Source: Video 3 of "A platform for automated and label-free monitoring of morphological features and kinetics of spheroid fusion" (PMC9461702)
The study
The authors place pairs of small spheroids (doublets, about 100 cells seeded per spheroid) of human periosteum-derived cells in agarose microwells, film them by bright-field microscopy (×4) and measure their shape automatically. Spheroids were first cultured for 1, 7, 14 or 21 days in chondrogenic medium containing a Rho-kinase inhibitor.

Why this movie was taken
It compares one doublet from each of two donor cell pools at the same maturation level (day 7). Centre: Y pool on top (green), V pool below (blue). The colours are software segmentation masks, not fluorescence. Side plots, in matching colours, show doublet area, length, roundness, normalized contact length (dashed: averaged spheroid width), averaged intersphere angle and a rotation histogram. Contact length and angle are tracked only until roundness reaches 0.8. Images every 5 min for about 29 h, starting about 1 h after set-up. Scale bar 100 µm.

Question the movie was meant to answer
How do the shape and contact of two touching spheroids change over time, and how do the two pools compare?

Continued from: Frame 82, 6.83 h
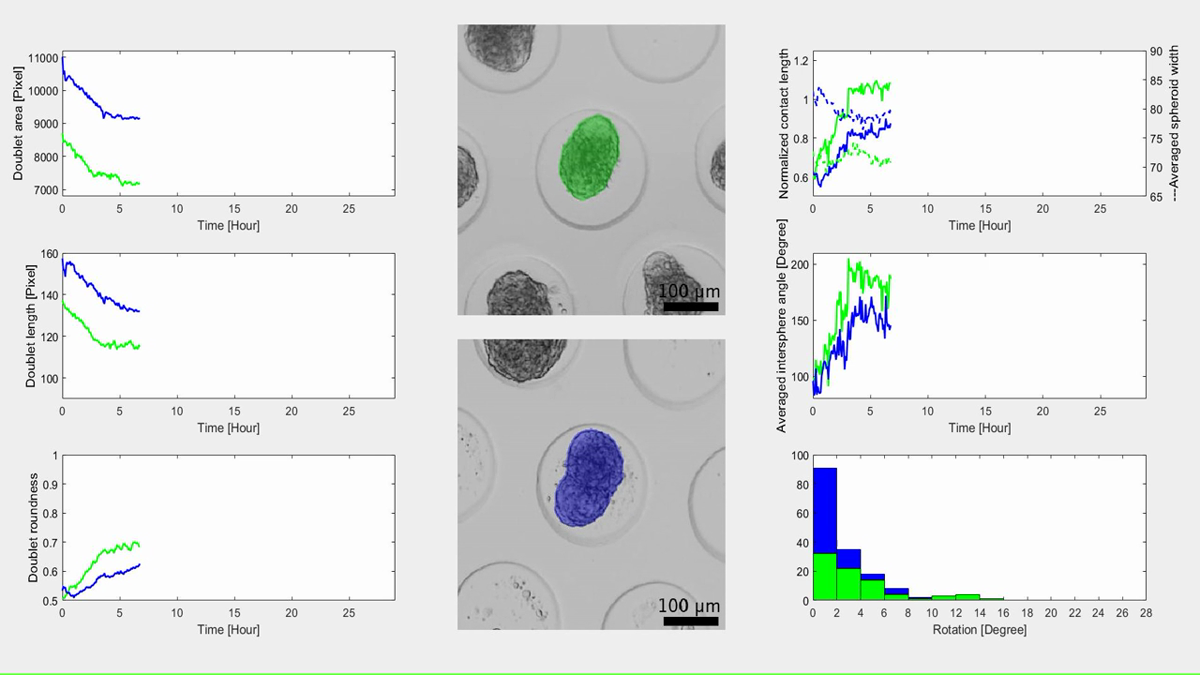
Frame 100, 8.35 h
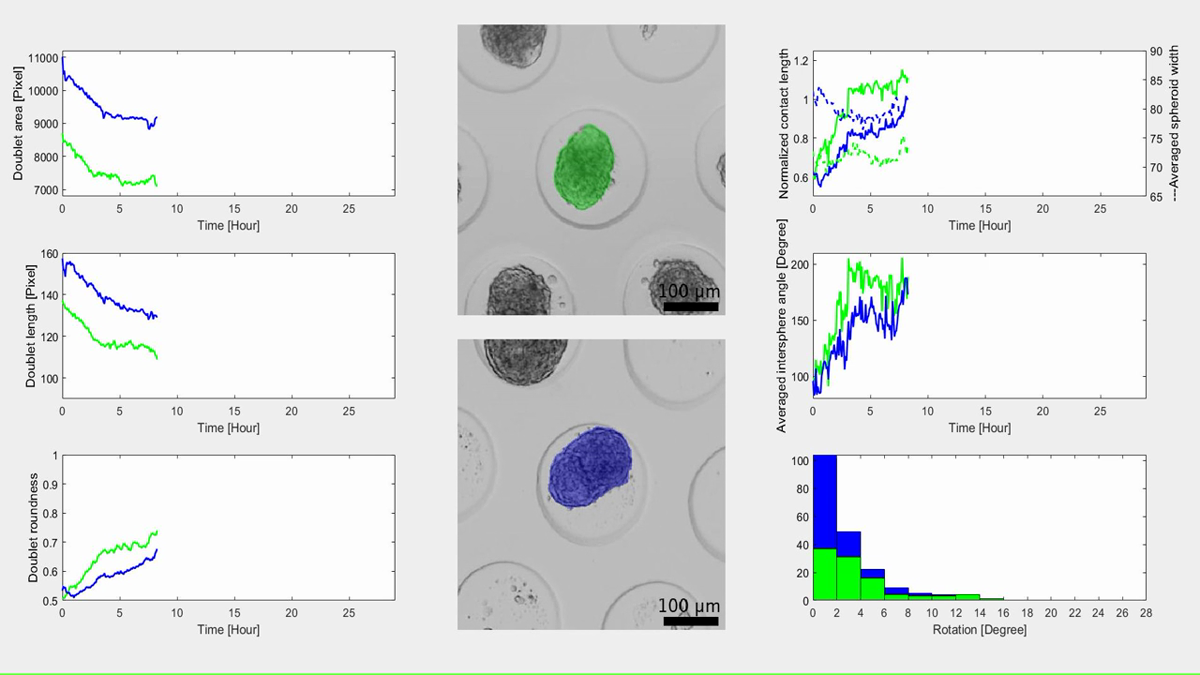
The Y doublet leaves its plateau and resumes rounding: its length drops from about 115 to 109 pixels, mostly after 7.6 h, and roundness rises from about 0.69 to 0.74. My earlier reading of near balance between surface tension and resistance was therefore too strong. Slow internal rearrangement probably let the tissue relax again, although tilting could foreshorten it. A small cell cluster left outside the mask at Y's flank also makes its late area dip poor evidence of compaction.

V speeds up too. Its roundness climbs to about 0.67 and normalized contact to about 1.0, so its neck is now about as wide as its lobes. Cells have nearly filled one flank, but a small notch and faint boundary between partners remain.

V swings roughly 30° clockwise between about 8.1 and 8.35 h, as its angle jumps toward 185° and its area rebounds. Some apparent neck opening may thus come from a changed view. Y swings clockwise and back again, consistent with wobble.

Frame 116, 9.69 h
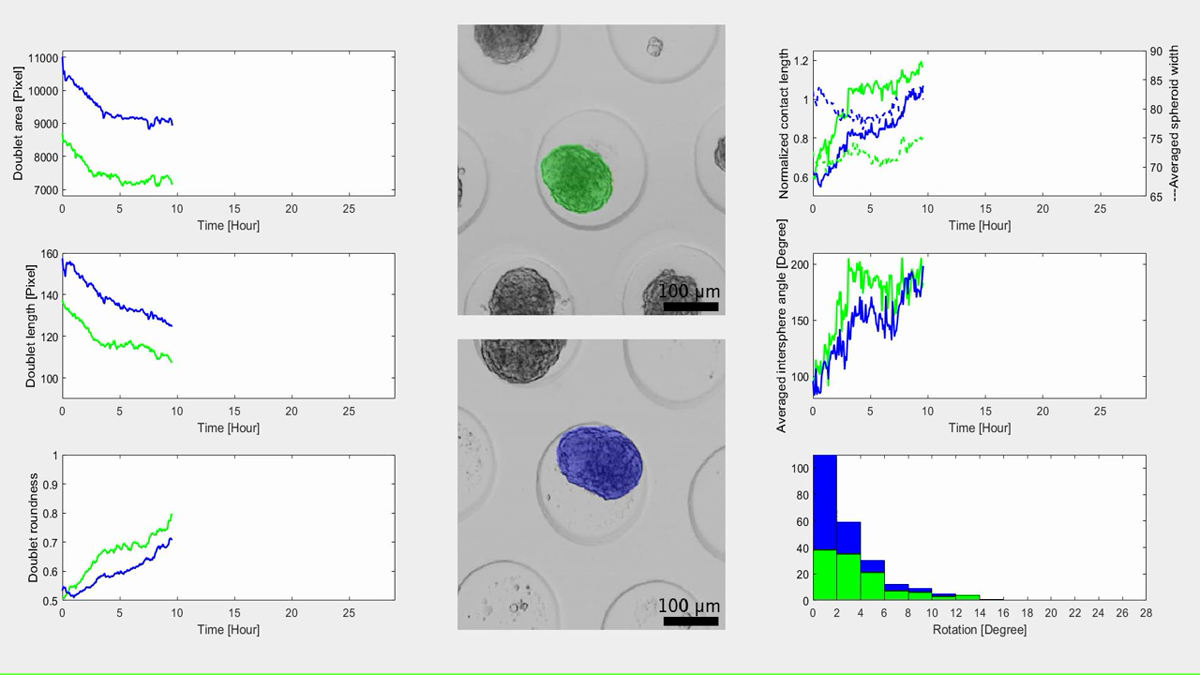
The Y doublet goes on relaxing into a single rounded tissue. Its roundness climbs from about 0.74 to 0.80, fastest after about 9.2 h, although its length drops only slightly. Averaged width rises and area recovers a little, so this is mainly reshaping, probably by cells moving toward the flanks, rather than compaction. The late rise coincides with a turn, so a changed view may contribute. At 0.80, Y is at the limit for neck tracking.

V follows by roughly two hours. It shortens to about 125 pixels, reaches a roundness of 0.71, and its contact exceeds its averaged width. Its cells nearly fill the remaining notch, leaving a flattened flank.

The pairs pivot oppositely: Y counterclockwise by nearly 80°, V clockwise by some 55°. In both, the inner cell pattern turns with the outline, so whole tissues rotate. V's persistence weakens my wobble reading without identifying a motor. The histogram bars appear stacked, since counts then match the image number; Y therefore turns more per interval than V.

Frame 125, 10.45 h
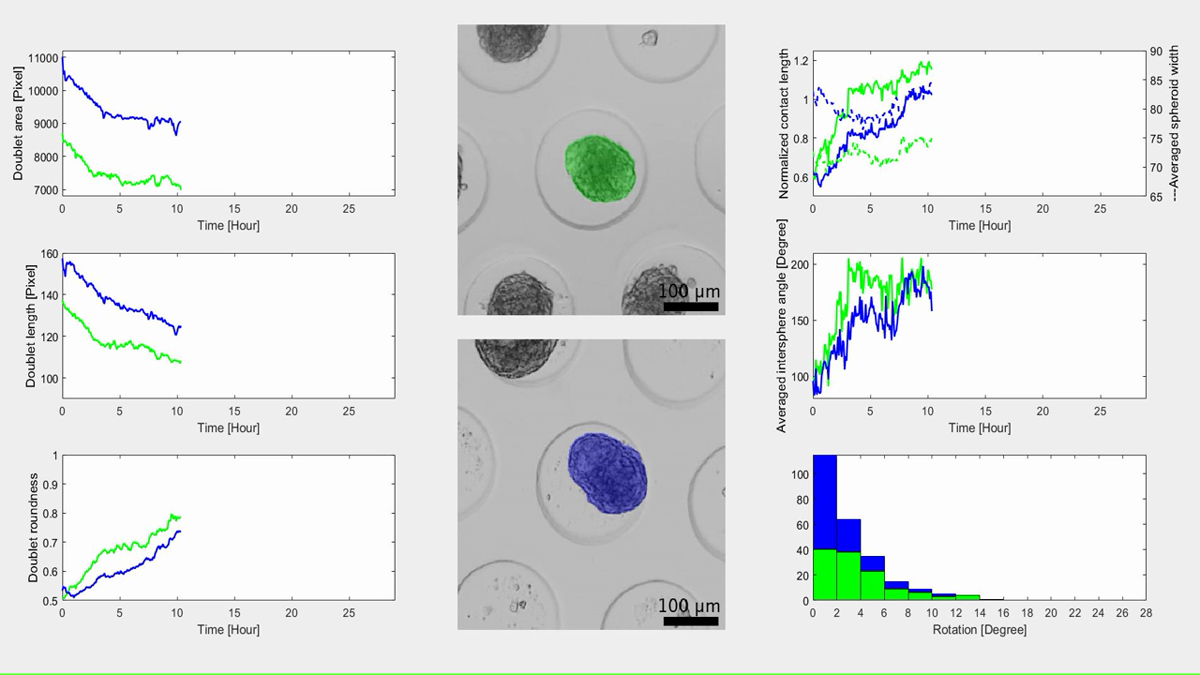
Y has paused near the rounded state, while V keeps closing the gap. Y's roundness slips from about 0.80 to 0.77 and recovers to 0.79 at nearly constant length, so the late surge I noted was partly transient. A shallow dent remains on one flank, suggesting that the cells there have not fully evened out the old junction. Its small area loss could be slow compaction or a changed view.

V's roundness rises from about 0.71 to 0.735, although its brief shortening to 121 pixels and its area dip both reverse, so the tissue did not undergo lasting compaction. Its cleft becomes distinct again on one flank as its angle falls from nearly 200° to about 160°. Contact stays slightly above 1, so the partners are not separating. Local cell rounding may have deepened the notch, or turning may have brought it into profile.

V continues clockwise by roughly 20–25°, while Y tilts briefly and returns, with little net turn.

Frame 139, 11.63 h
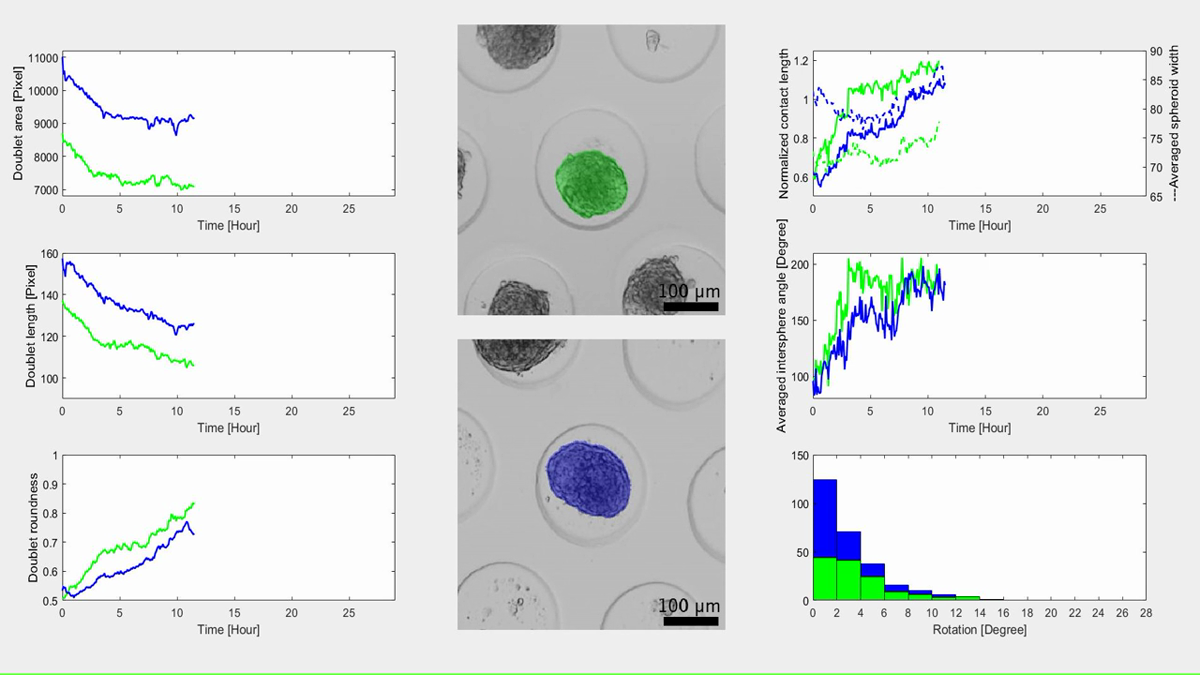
The Y doublet now passes its last neck-defined stage and becomes effectively one rounded tissue. Its roundness climbs from about 0.79 to 0.83, and its contact and angle traces stop near 11 h, as planned beyond 0.80. Length falls only a pixel or so and area is nearly flat while averaged width rises, so its cells are probably still shifting from the ends toward the flanks. The pause at 10 h was therefore temporary, and the old dent is now nearly smoothed out.

V rounds to about 0.77 by roughly 11 h, then slips to about 0.73 as its length creeps up to 126 pixels. Its area is steady and its contact rises to about 1.08, so the partners are not separating. The loss of roundness comes as V turns: its long axis first goes more upright, reopening a flank notch in profile, then swings back counterclockwise. A changed view is the likeliest cause, although brief cell rearrangement could contribute. This reversal also weakens the case for V's persistent clockwise turning. Both pairs drift within their wells, so passive motion remains possible.

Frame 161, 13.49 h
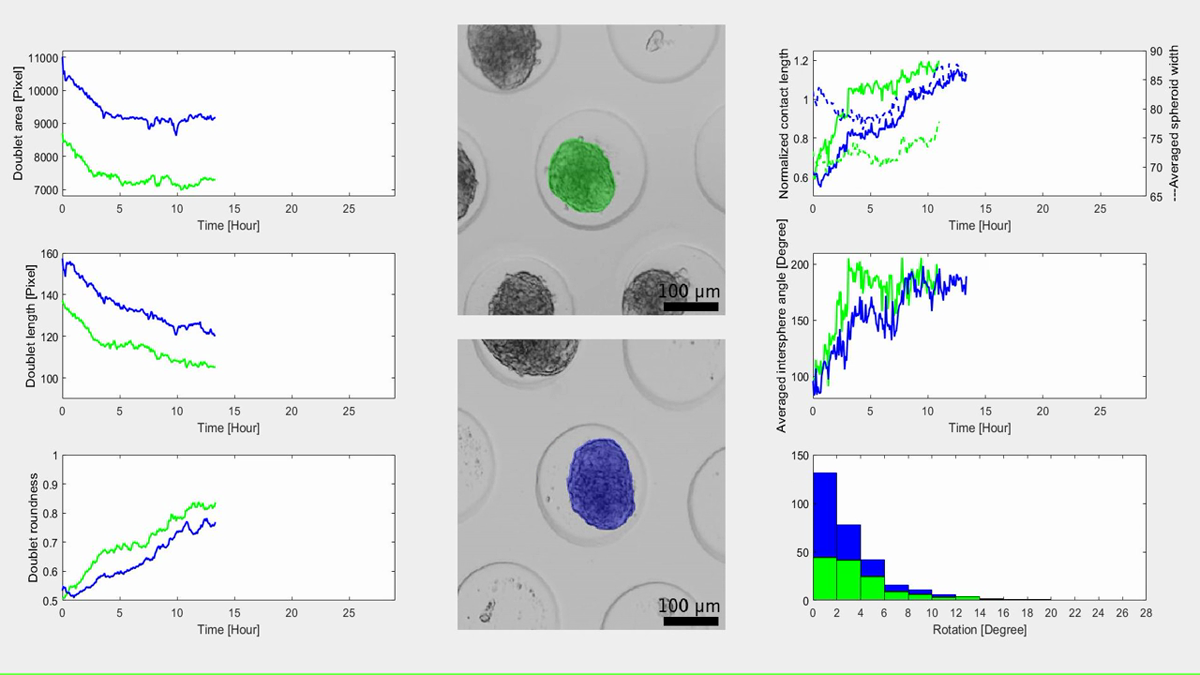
The V doublet regains the rounding it had lost and goes slightly further. It shortens from about 126 to 120 pixels at nearly constant area, and its contact rises to about 1.12, so its cells are probably still reshaping the pair rather than compacting it. Roundness recovers from 0.73 to about 0.77, dips and recovers again. These reversals fit a changing view or small transient rearrangements, not a return toward separation.

Y has slowed again. Its roundness holds near 0.82–0.83 and its length near 105 pixels, as expected when nearly even surface curvature leaves little driving tension. It is still a slightly angular oval, and its area rises about 2–3%, which argues against continuing compaction.

V swings some 60° clockwise after about 13.1 h, with its largest steps yet, near 20°. Y also turns clockwise, by roughly 45°, over the same half hour, but its histogram bars no longer grow, so later counts cannot compare the pools' rotation. Neighbouring spheroids shift too, keeping passive motion plausible.

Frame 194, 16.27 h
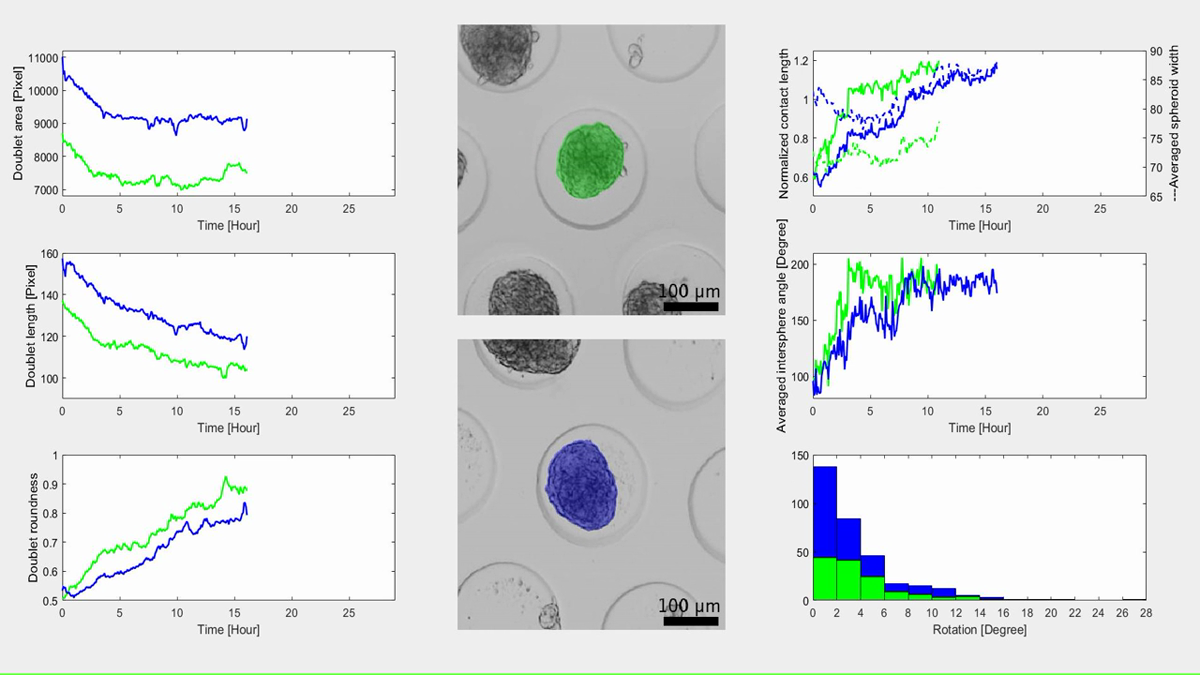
Y is now close to a single rounded tissue, while V reaches the edge of that state. Y's length dips to about 100 pixels and its roundness peaks near 0.92 at about 14.2 h, then settles near 0.88–0.89, so its slowing at 13.5 h was only a pause. Y's area rises by about 6% to 7,800 pixels and partly falls back. That is too fast and reversible for growth; the tissue probably turned a broader face or spread slightly, with loose cells at its flank adding to the outline.

V's roundness creeps from 0.77 to about 0.80. A late spike to 0.83 comes with a brief area loss, so it was not lasting compaction. V gets there about five hours after Y, so its lag has widened and a delayed start no longer explains it. Relaxation time scales with radius in the viscous-drop model, so V's roughly 13% larger starting size also seems too small. Lower tension relative to viscosity, or more matrix, could slow V, but one pair each cannot tell. In other human spheroids, mesenchymal pairs fused more slowly despite higher apparent surface tension (PMC7387529), so slow fusion need not mean weak tension.

V turns clockwise past horizontal, by roughly 115° until about 14.8 h, then a similar amount back past upright, with one step of 26–28°. The inner cell pattern turns with the outline, so these are real turns that reverse.

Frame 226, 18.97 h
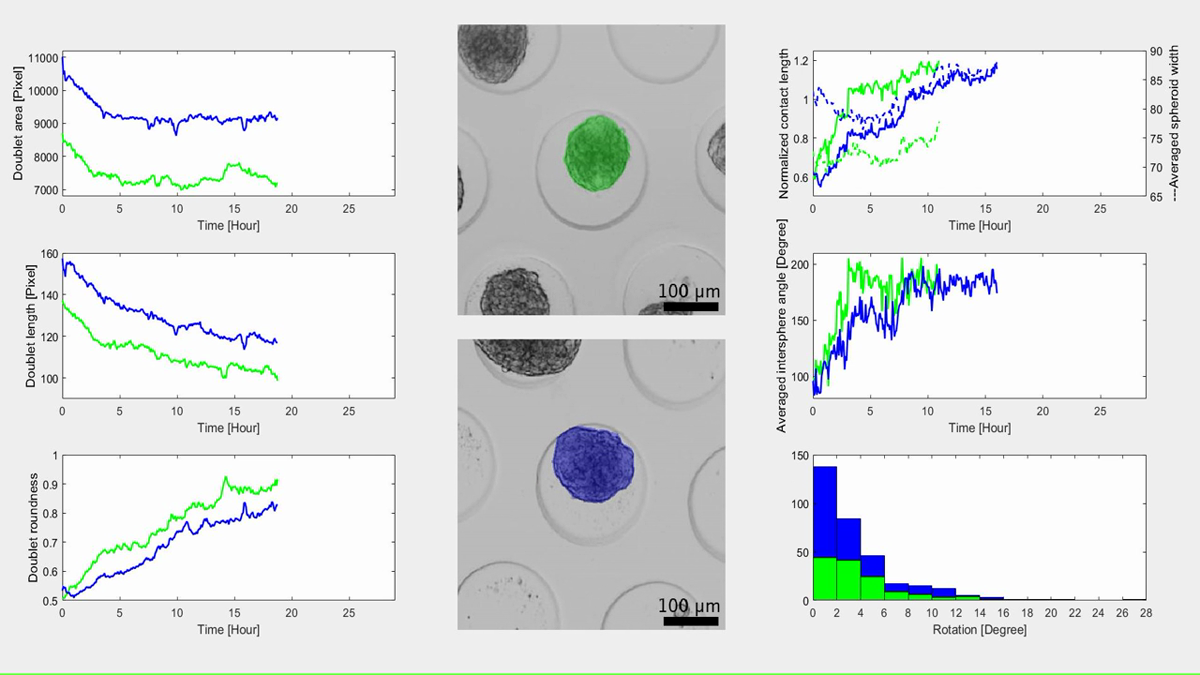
Both pairs are now in the slow final stage of coalescence, in which each behaves as one tissue smoothing its remaining bulges. V's roundness dips just below 0.80, then climbs to about 0.83, mostly after 17.5 h. Its length stays near 117–120 pixels and its area near 9,150, so its cells are probably still redistributing without net compaction. Its outline keeps angular shoulders, and its contact and angle traces have stopped near 16 h. Y passed this roundness around 11.6 h, so V's lag has grown to roughly seven hours.

Y rounds from about 0.88 to 0.91, this time gradually, as its length falls to about 99–101 pixels. Its area returns to about 7,200, close to its level before the 14 h rise, which confirms that the rise was not growth. Most of the loose cells beside its flank also leave view, with one still faintly visible, so tightening, a changed view and cell loss could all contribute.

V swings toward horizontal, back toward upright, then broad again, more like rocking than sustained rotation.

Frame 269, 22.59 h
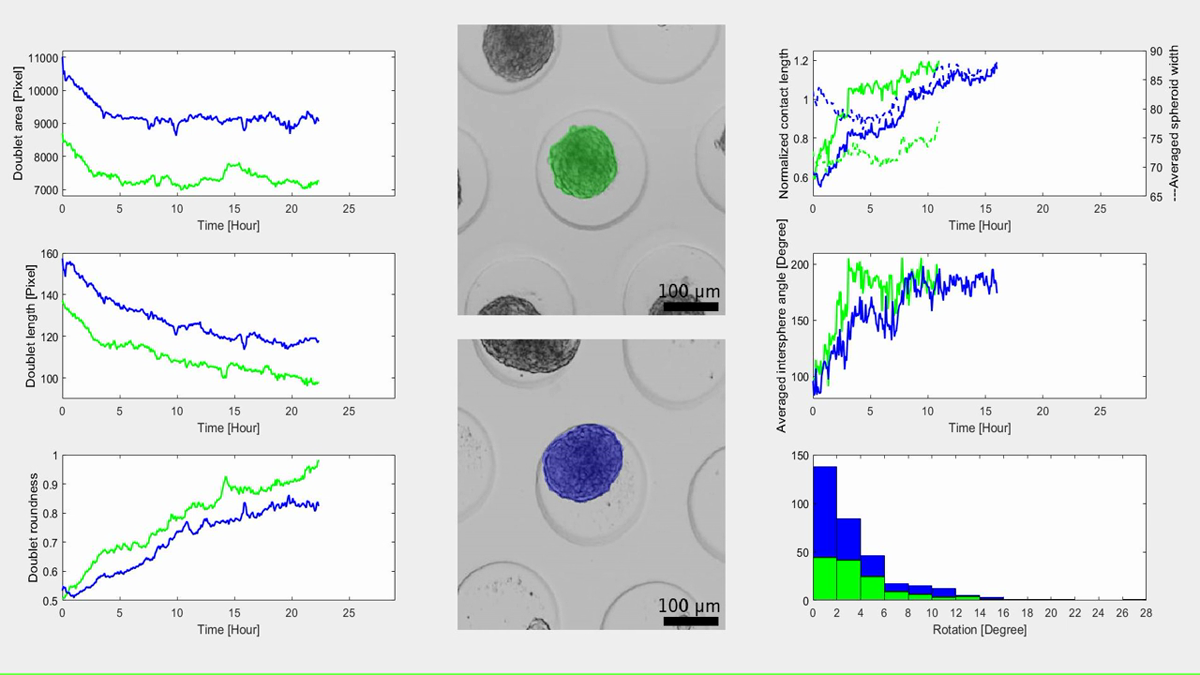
Y finishes most of its remaining rounding, whereas V stalls as a short oval, so the pools diverge again. Y's roundness holds near 0.90 until about 20 h, then climbs to about 0.98, fastest after 21 h, as its length falls from roughly 101 to 97 pixels at nearly constant area. Its cells are probably still moving from the ends toward the flanks. Several now bulge from one shoulder and count in the outline, so the late surge may partly reflect loose edge cells or a turn. Near-circular proportions do not mean a smooth, tightly compacted surface.

V's roundness touches about 0.86 near 20 h, then returns to about 0.83, with length and area little changed overall. Its angular shoulders do soften, so surface cells may still be smoothing local bumps while the whole tissue resists further shortening, perhaps through matrix or crowding. The roundness gap has widened from about 0.08 to 0.15, but earlier pauses ended, so this may not be arrest.

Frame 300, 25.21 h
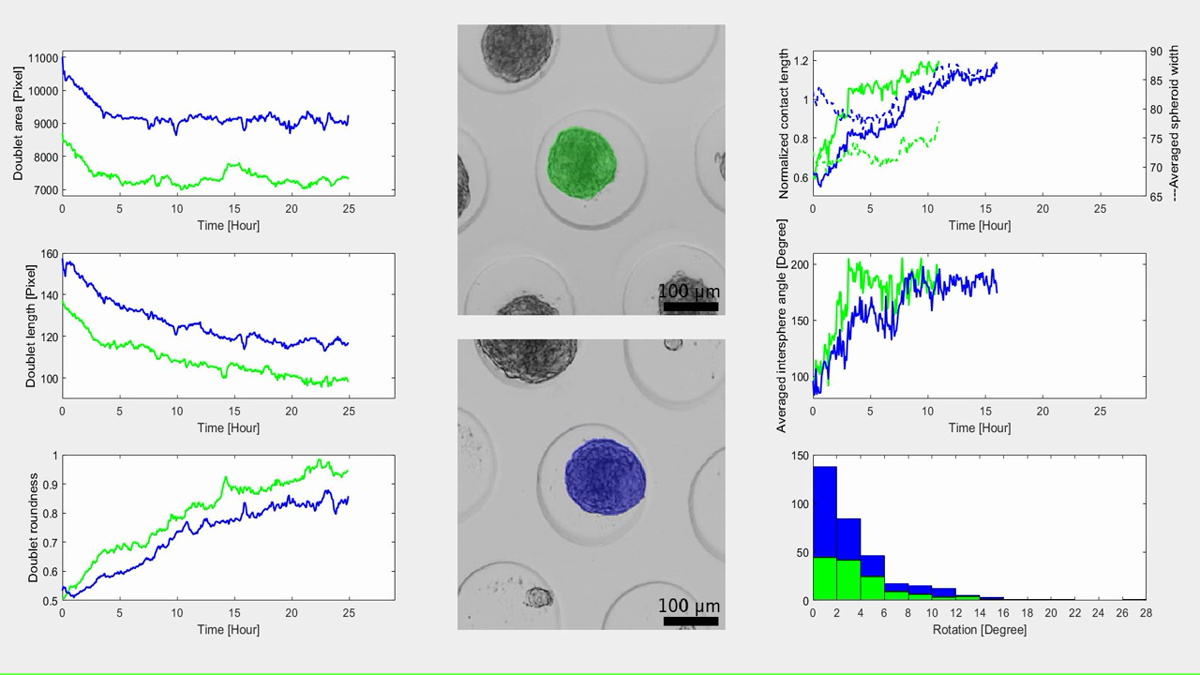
The divergence between the pools was partly transient: Y gives back some of its near-circular shape, while V ends slightly rounder. Y's roundness falls from about 0.98 to 0.93, then settles near 0.94-0.95, as its length rises slightly to about 98-100 pixels. The cell bulge on its shoulder shrinks over the same period, so my reading that Y had almost finished rounding was too strong; those edge cells, or its orientation, probably inflated the peak. Both tissues are still fused and neither compacts, because their areas hold or rise slightly.

V begins its largest turn yet. From about 23.2 h it spins clockwise as one body by more than 200°, in steps of up to about 27° per image. A paler pole of the tissue travels with the outline, so this is real rotation and not an ill-defined long axis. It is far more sustained than the rocking I described. V's roundness climbs to about 0.88 near 23.2 h, drops to about 0.80 as the spin starts, then recovers to about 0.85. That swing is too quick and reversible for lasting remodelling, and a changed view is its likeliest cause. Neighbouring tissues and loose clusters also shift, so fluid motion could drive the spin as well as cell traction. The gap is now about 0.1.

